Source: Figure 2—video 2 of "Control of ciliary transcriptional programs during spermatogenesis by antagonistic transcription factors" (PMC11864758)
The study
The authors ask what two related mouse proteins, Xap5 and Xap5-like (Xap5l), do in sperm formation. Earlier work linked Xap5 to flagella in the green alga Chlamydomonas, and Xap5l was known to be highly expressed during spermatogenesis. They made mice lacking each gene and examined the testes and sperm.

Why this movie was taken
It is the knockout half of a pair, with wild-type sperm in Figure 2—video 1. It shows living, unfixed sperm from a Xap5l knockout male made by CRISPR-Cas9. Per the methods, cauda epididymides were dissected in human tubal fluid medium at 37°C, incubated for 15 min to release sperm, and the suspension recorded on a Leica total internal reflection fluorescence microscope. No dye or marker is mentioned; the image is a single greyscale panel. Motility was scored as any movement of the flagellum during a 10 s observation cycle. Scale bar 20 µm. No clock is printed, and the frame interval and total duration are not given.

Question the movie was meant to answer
How do sperm from Xap5l knockout mice move, and what proportion of them move?

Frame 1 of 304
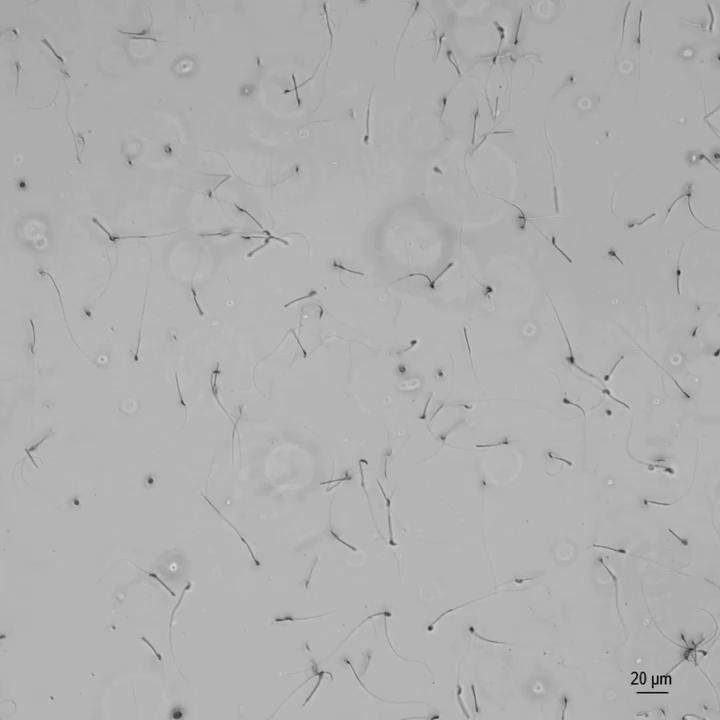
These are mature mouse sperm from a Xap5l knockout male, released from the cauda epididymis, where sperm are stored and have normally gained the capacity to swim. Each normal cell has a hooked head carrying the compacted genome, a roughly 20 µm midpiece wrapped in mitochondria, and a long, thin principal piece. From other work, dynein motors slide the axoneme's microtubule doublets to bend the flagellum, with ATP from mitochondria and from glycolysis along the principal piece. XAP5L is not a known motor part; if it acts earlier, during sperm formation, its loss would show up here as faulty construction or function.

Sperm reach the cauda in this knockout, so spermatogenesis is not wholly blocked. Their shapes vary: some have a fairly straight, full tail, whereas others bend sharply near the head or midpiece, show only a short, dark rod, or clump with neighbours. The rods match the midpiece in length, so their principal pieces may be missing or merely too thin or out of focus to see. Round bodies among them could be detached heads, cytoplasmic remnants or other cells.

A single frame cannot separate a paralysed flagellum from one caught mid-beat; the test is which tails change shape next.

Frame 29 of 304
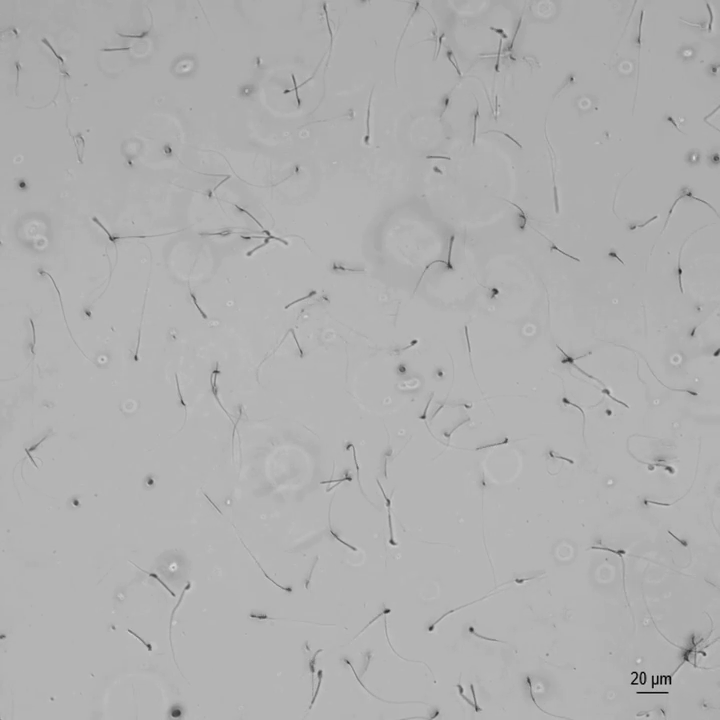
The flagella of this knockout sort into two groups: a minority that actively bend and a majority that hold their shape. On one full-length sperm, right of centre, the tail goes from nearly straight to sinuous while the head stays near one spot. Next to it, a sperm brings its head up against a cluster and then swings its midpiece back and forth about that contact. These changing curvatures mean that dynein still slides doublets in some axonemes, so loss of XAP5L does not abolish the motor. Some of this beating is propulsive: one sperm in the lower left half, one near the bottom right and one near the right edge each shift their heads by roughly 25–30 µm, with their tails behind.

Many others, including sharply folded ones, keep the same angle and position, consistent with immotility; drift would have moved them if they were free. Whether they are misbuilt, short of ATP or dead cannot be seen.

One apparent rod rocks repeatedly, so at least some rods probably carry a beating principal piece too thin or blurred to resolve.

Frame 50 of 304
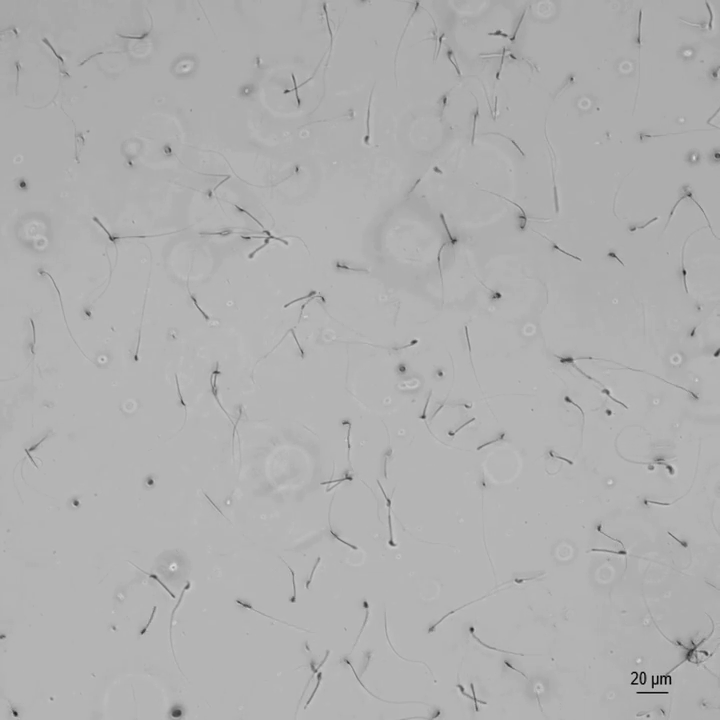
In this knockout, the motile minority do two things: some pivot about a held point, and others swim. Near the centre, one cell or linked pair repeatedly folds and straightens about a dark junction, so dynein is driving reversible bending, not leaving a permanent kink; the whole unit also creeps forward by about 16 µm. In the cluster right of centre, a flagellum sweeps through a wide angle while its base stays put, and the full-length neighbour alternates between curved and nearly straight shapes with little head displacement. Adhesion to glass or other cells probably holds these two, so their poor progress does not prove weak force. Near the upper right edge, a cell with a flexing tail advances head-first about 20 µm, and sperm left of and below the centre gain about 15 µm each, so progressive swimming is not a rarity among the beating cells.

Most other flagella, including many full-length ones, hold their shape, so a tail of normal length is not enough for motility here. An axonemal, energetic or viability defect could explain them. Without the frame interval, beat rate cannot be judged.

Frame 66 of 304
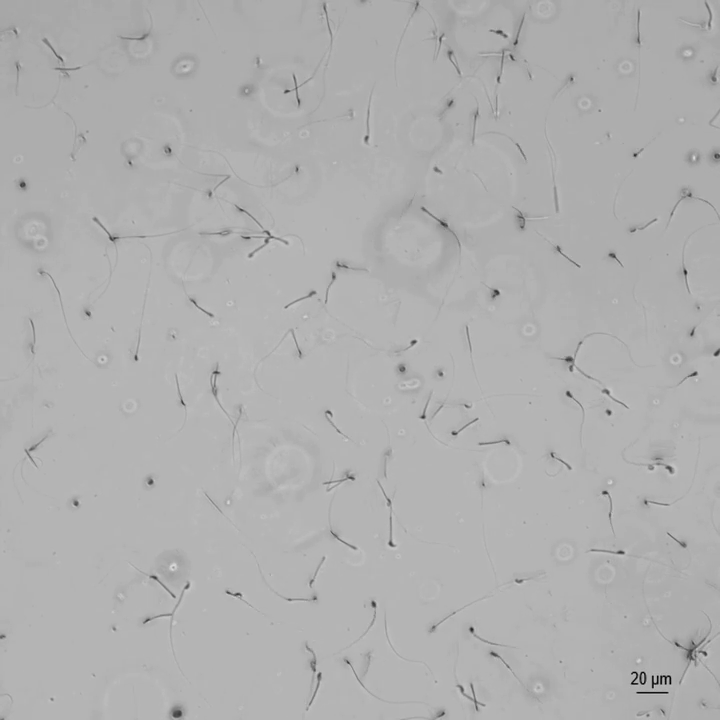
In the beating minority, bends recur in a regular order, as expected if dynein activity is still being switched on and off around the axoneme. The cell or pair near the centre goes from folded to straight, folds again and is straight once more, a cycle that takes roughly 11–14 frames, and it moves on by about 12 µm as it does so.

Among these cells, progress is uneven. One sperm in the lower right half moves head-first about 24 µm, trailing a flexing tail, and three sperm in the lower left half each gain about 17–18 µm, so their beats yield net thrust. In contrast, a flagellum in the cluster right of centre arcs widely while its head end stays against the cluster. Tethering probably diverts its force into rotation, and attached neighbours may be moved passively. "Any movement" scoring would still count such pivoting cells as motile.

Most other full-length sperm keep their shape through these cycles, which argues against simply having been caught between bends.

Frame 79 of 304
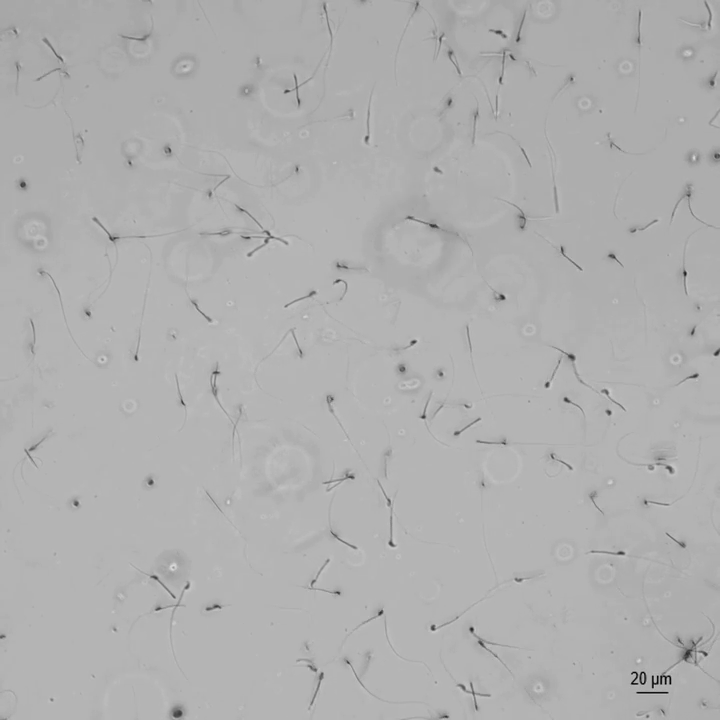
In this knockout, some sperm that look like short rods do carry a principal piece, so apparent tail length is a poor guide to how the flagellum was built. A rod right of centre, below the cluster, comes to show a long, straight tail extending from the dark spot at its end, while the other end is blunt. That fits a hairpin sperm, folded back at the far end of the midpiece so that the head lies where the tail emerges; a retained cytoplasmic droplet at the spot is the alternative. A sperm left of it shows its full tail, loses it and regains it while the region near its head curls and straightens; three-dimensional beating probably carries the tail through the focal plane.

In the cluster, the sperm that had been pivoting against its neighbours pushes its head out on the far side, first straight, then bent sharply downward, ending about 20 µm from where it was held with its tail still crossing the cluster. It seems to be pulling free. A lower sperm advances only about 10–15 µm, ending against a neighbour. Most others hold their shape.

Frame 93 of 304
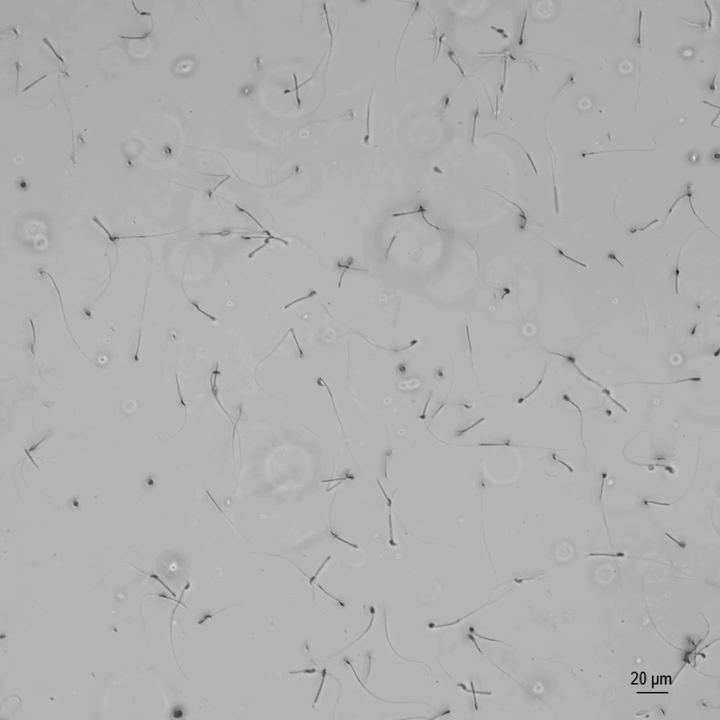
A motile knockout sperm has come free of the cluster right of centre and is swimming, showing that its flagellum can turn bending into thrust once its head is no longer held. Its head first swings wide and then back, ending about 21 µm farther from the cluster, with the midpiece bending from side to side as it goes. The thin principal piece still trails back across the cluster, as expected for a flagellum about 100 µm long, so contact with the cluster need not mean that the tail is held.

Left of it, another full-length sperm coils sharply just behind its head, partly relaxes and moves on about 13 µm, so its proximal axoneme makes strong, reversible bends. The central unit folds again while a second rod beside it swims past. Toward the upper right, a sperm moves head-first about 15–20 µm trailing an extended tail.

Most other cells, both sharply folded and full-length, hold their posture, so the mixed population persists. This is consistent with an uneven defect between cells, but does not reveal its cause.

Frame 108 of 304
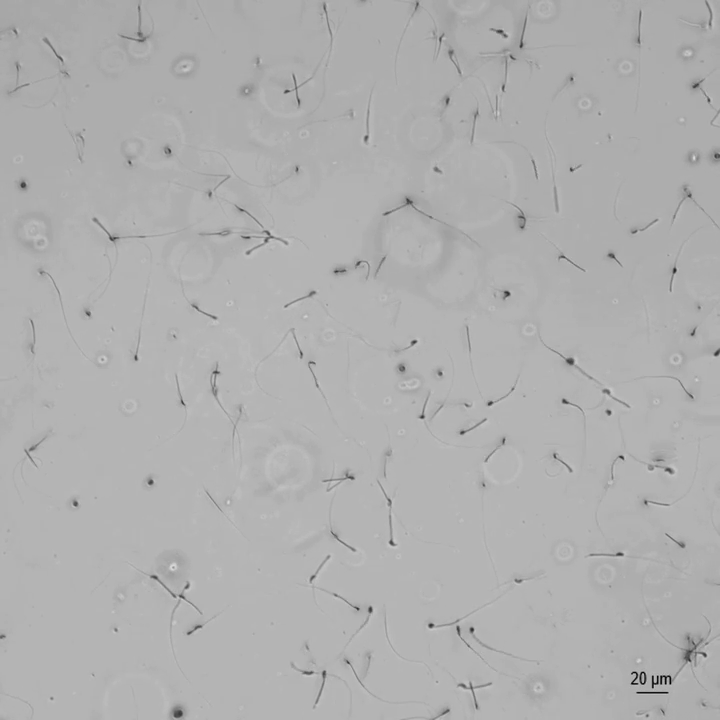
The beating knockout sperm keep cycling through bends, and much of that beating now shifts the cells. The central unit goes from folded to open, folds and opens again. A stiff rod lies on one side of its dark junction; on the other, a flexing segment of midpiece length ends in a small dot from which a thin tail tapers away. This looks like a beating sperm whose head is stuck to a second, rigid sperm, dragging it along. A third rod, which had been passing beside it, swims away below.

The sperm released from the cluster right of centre swings its head and midpiece toward vertical and partway back while moving about 19 µm. Below it, another rod pivots by roughly 50° while its tail stays in place, consistent with local bending against a held principal piece. Left of them, a sperm unloops behind its head, shifts about 10–15 µm and curls again. Another, lower right, advances about 15 µm with its tail behind it.

Most other cells, including many full-length ones, remain rigid. Their persistent stillness supports true immotility, but not whether the fault is axonemal, energetic or loss of viability.

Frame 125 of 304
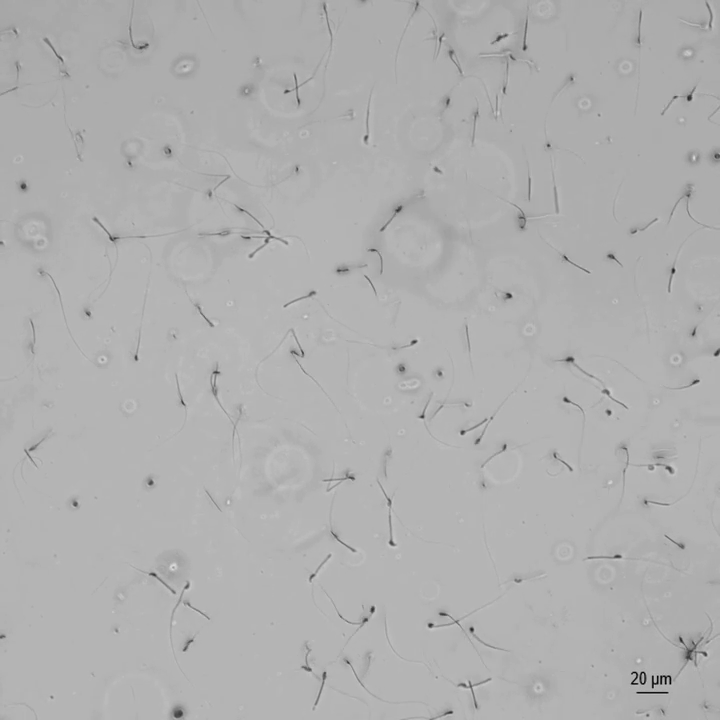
The motile knockout sperm still generate large, reversible bends close to the head, so dynein remains effective in their proximal flagella. Near the bottom centre, a sperm that has been advancing runs into a neighbour: it sweeps its head and midpiece from a nearly straight line to hanging downward, then back, ending strongly curled against the neighbour's head, with a net gain of less than 10 µm. The collision probably turns thrust into head swinging; with the flagellum obstructed, a hyperactivated-like waveform cannot be judged.

The sperm released from the cluster right of centre keeps swimming. Its head swings to one side, back and downward, ending about 25 µm away, its tail extended behind it. Nearby, another rod pivots and returns close to its first angle. A sperm in the lower right half reorients and shifts its head about 15 µm, crossing a neighbour, and the central pair reopens after folding again.

Most others, full-length or sharply bent, remain fixed even beside beating cells, so the division between active and rigid flagella persists.

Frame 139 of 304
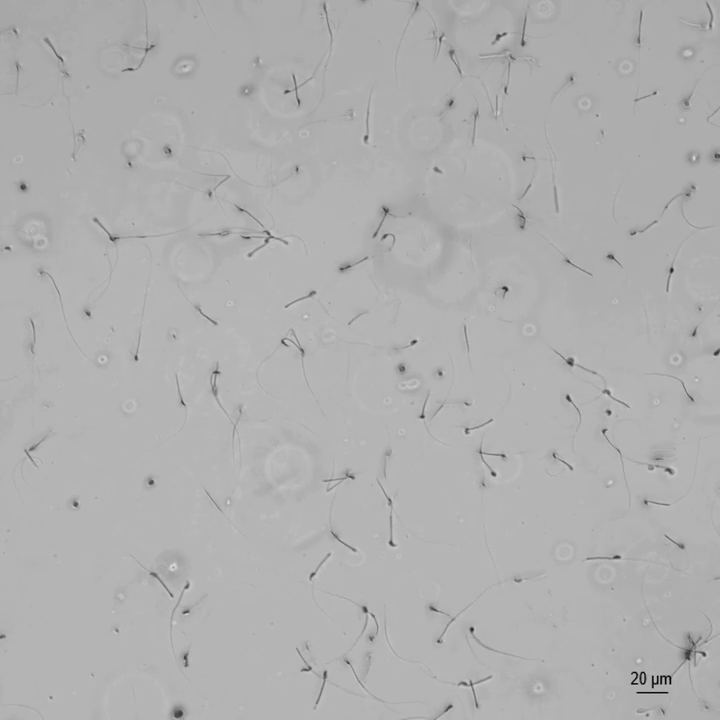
The motile knockout flagella still send bends along the principal piece, not only around the midpiece, so at least some distal axonemes have working dynein. In the right half, a thin tail projecting from a dark junction goes from straight to hooked to a long curve, then back to nearly straight while the junction stays put. That recurring change favours active bending over passive dragging.

Just below the cluster right of centre, the released sperm moves head-first about 20 µm with its tail behind it, ending across a neighbour's rod, so its thrust is sustained. Farther right, a hooked sperm opens into a long sinuous shape as its head swings about 15 µm. The bottom-centre sperm swings its midpiece down again, away from the curled posture, and begins to pass its neighbour.

Just left of centre, a curling sperm swims across a sharply bent one; together they look like a single zigzag, but the bent cell underneath keeps its angle throughout. Most other cells, including full-length ones, still hold their shape.

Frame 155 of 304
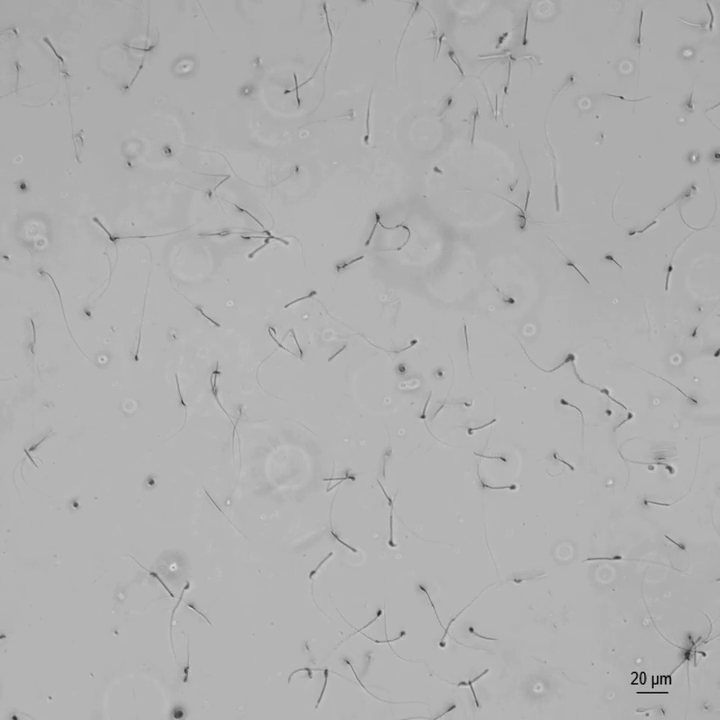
The most active knockout sperm still reverse large bends in both the midpiece and the principal piece, so dynein can act along much of their flagella. Below the cluster right of centre, the released sperm swings its head down, across to the left, then back to point right, and gains about 15 µm, drawing its trailing tail past the rod above, which beats separately and keeps nearly the same direction. Near the bottom centre, the obstructed sperm has slipped past its neighbour and moves on by about 20 µm, so contact delayed rather than stopped it.

Farther right, the principal piece beyond the dark junction arcs widely, straightens, then makes a deep bend. Beside the central pair, a hooked flagellum straightens and recurls repeatedly. One right-half sperm shifts its head about 15–20 µm, up against a neighbour.

Most cells on the left, full-length ones included, keep their posture, although a top-left sperm swings its midpiece as it advances about 10 µm, so the motile cells are unevenly spread and local counts could mislead.

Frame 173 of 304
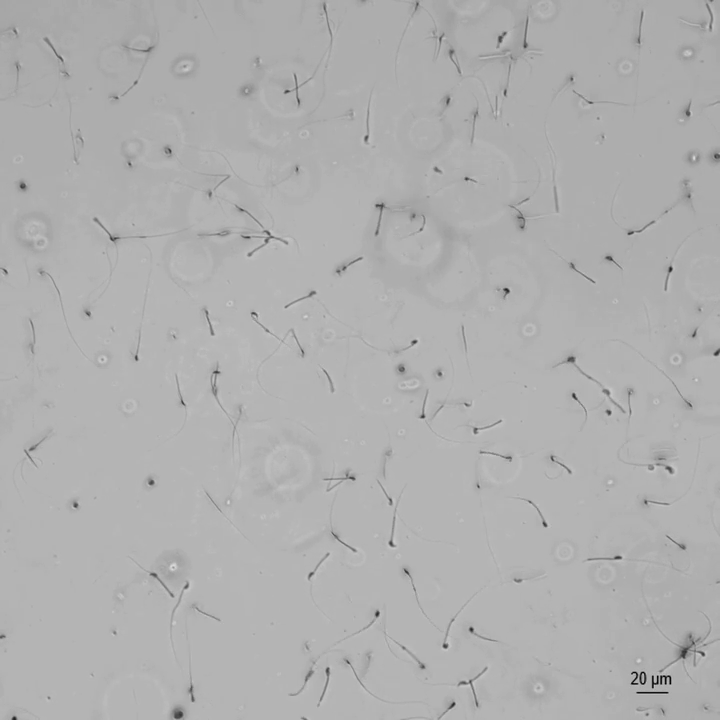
Sustained swimming continues in the knockout sperm that pulled out of the cluster right of centre. Its head travels about 30 µm down and to the right, with the midpiece alternating between curved, hooked and nearly straight and the head swinging from side to side, so the path is uneven. The rod above, with its own dark spot and long thin tail, stays behind; it tilts upward and then returns almost level, as expected of a beating cell that is still anchored.

Farther right, a sperm whips its head and midpiece through a wide arc, from folded downward to upright, and works its way about 15 µm past a neighbour's rod. Near the bottom centre, a sperm that had been caught against a neighbour moves on about 23 µm, while another beside it swings and recurls in place. Anchored and free cells thus make similarly large bends, and the difference in progress probably lies in attachment rather than in the motor.

Most cells, especially on the left, remain rigid, so restraint limits progress in some active cells without obviously explaining the inactive majority.

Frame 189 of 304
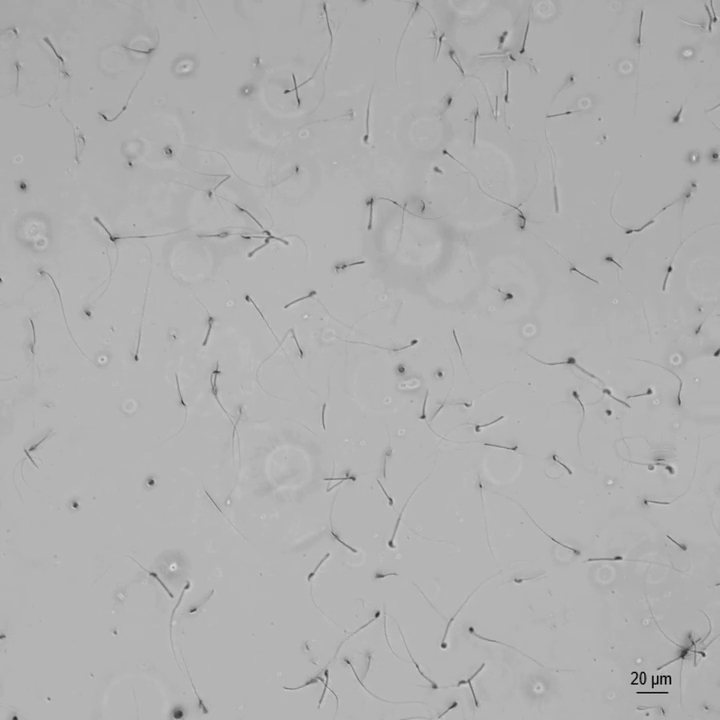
Several knockout sperm are now travelling steadily, so thrust in this population is not confined to one cell. The sperm that left the cluster keeps swimming, its hooked flagellum opening into a long trailing tail as the head advances roughly 25 µm to the tip of a neighbour's rod. It weaves rather than running straight, but thrust maintained since its release supports attachment as what had limited it.

A sperm to the upper right of centre that looked like a short stub extends, draws back, hooks and extends again while its head advances about 23 µm; its tail trails back across a knot of other cells without being held there. Fully stretched, it shows over 60 µm of flagellum, another warning against reading short outlines as truncation. The central pair and the cell beyond the dark junction farther right also keep throwing reversible bends.

Left of centre, a hooked flagellum straightens as its cell gains about 12 µm, and a rod swims on, so motility there is sparse, not absent. Most full-length neighbours stay rigid, leaving the cause of immotility unresolved.

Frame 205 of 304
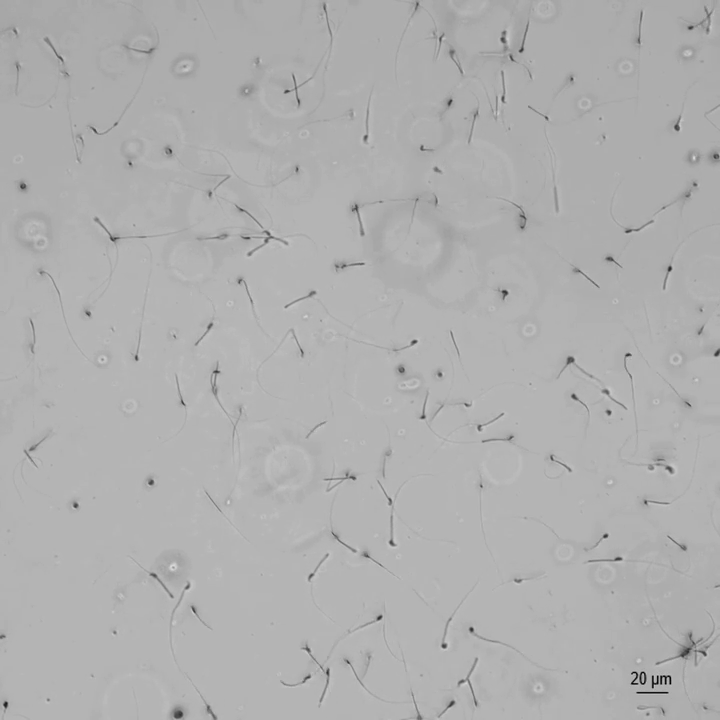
Contact with a neighbour does not stop the free-swimming knockout sperm, so its flagellum still has enough working dynein to redirect and drive it. The head passes through a sharp hook, turns away from the neighbour's rod and ends about 20 µm off, with a long tail behind. Steric deflection could have set its new heading as much as a change in its own beat.

Thrust remains in others: a sperm in the right half shifts head-first roughly 25 µm, and one below the centre about 14 µm. Toward the upper right, a rod swims blunt end first, its dark spot and thin tail following about 15 µm behind their earlier place. This is how a hairpin sperm would move, with the fold in front and the head carried backward; hairpin sperm of another mouse mutant also progress backward (PMC9941515). The stub-like sperm above centre folds, reaches out and folds again as it gains about 14 µm.

In the left half, one rod pivots by about 90°, but most cells keep their shape, including many full-length ones.

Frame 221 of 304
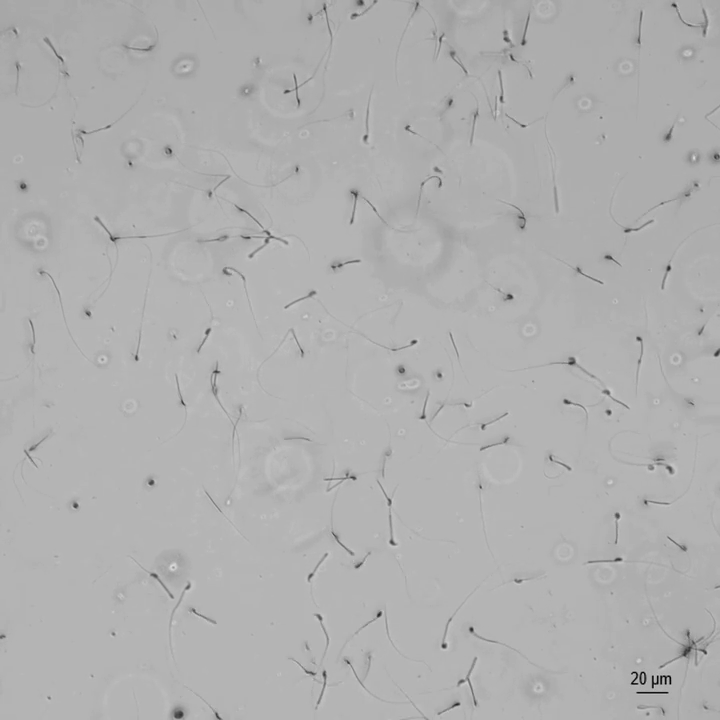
The beating knockout sperm make large, reversible bends whether they are travelling fast or slowly. Above centre, a sperm stretches out, hooks, swings its head downward, then lifts it and hooks again, yet gains only about 10–13 µm. Above it, a cell that looked like a short hooked stub opens into a rod with a long tail and keeps flexing as it moves on about 16 µm, again showing that an outline can hide a full flagellum.

Farther right, the principal piece beyond the dark junction goes from a short, folded profile to a long wave, then to nearly straight, while the rod opposite barely moves. That favours bending generated within the distal flagellum over dragging by the midpiece. This cell really is held: its junction has kept its place since the start. Its neighbour swings its head through roughly 90° and returns upright, a little farther along.

On the left, a hooked sperm recurls as it gains about 12 µm, and a top-left midpiece straightens, but most cells hold their posture, so activity remains restricted to the same kind of mixed minority.

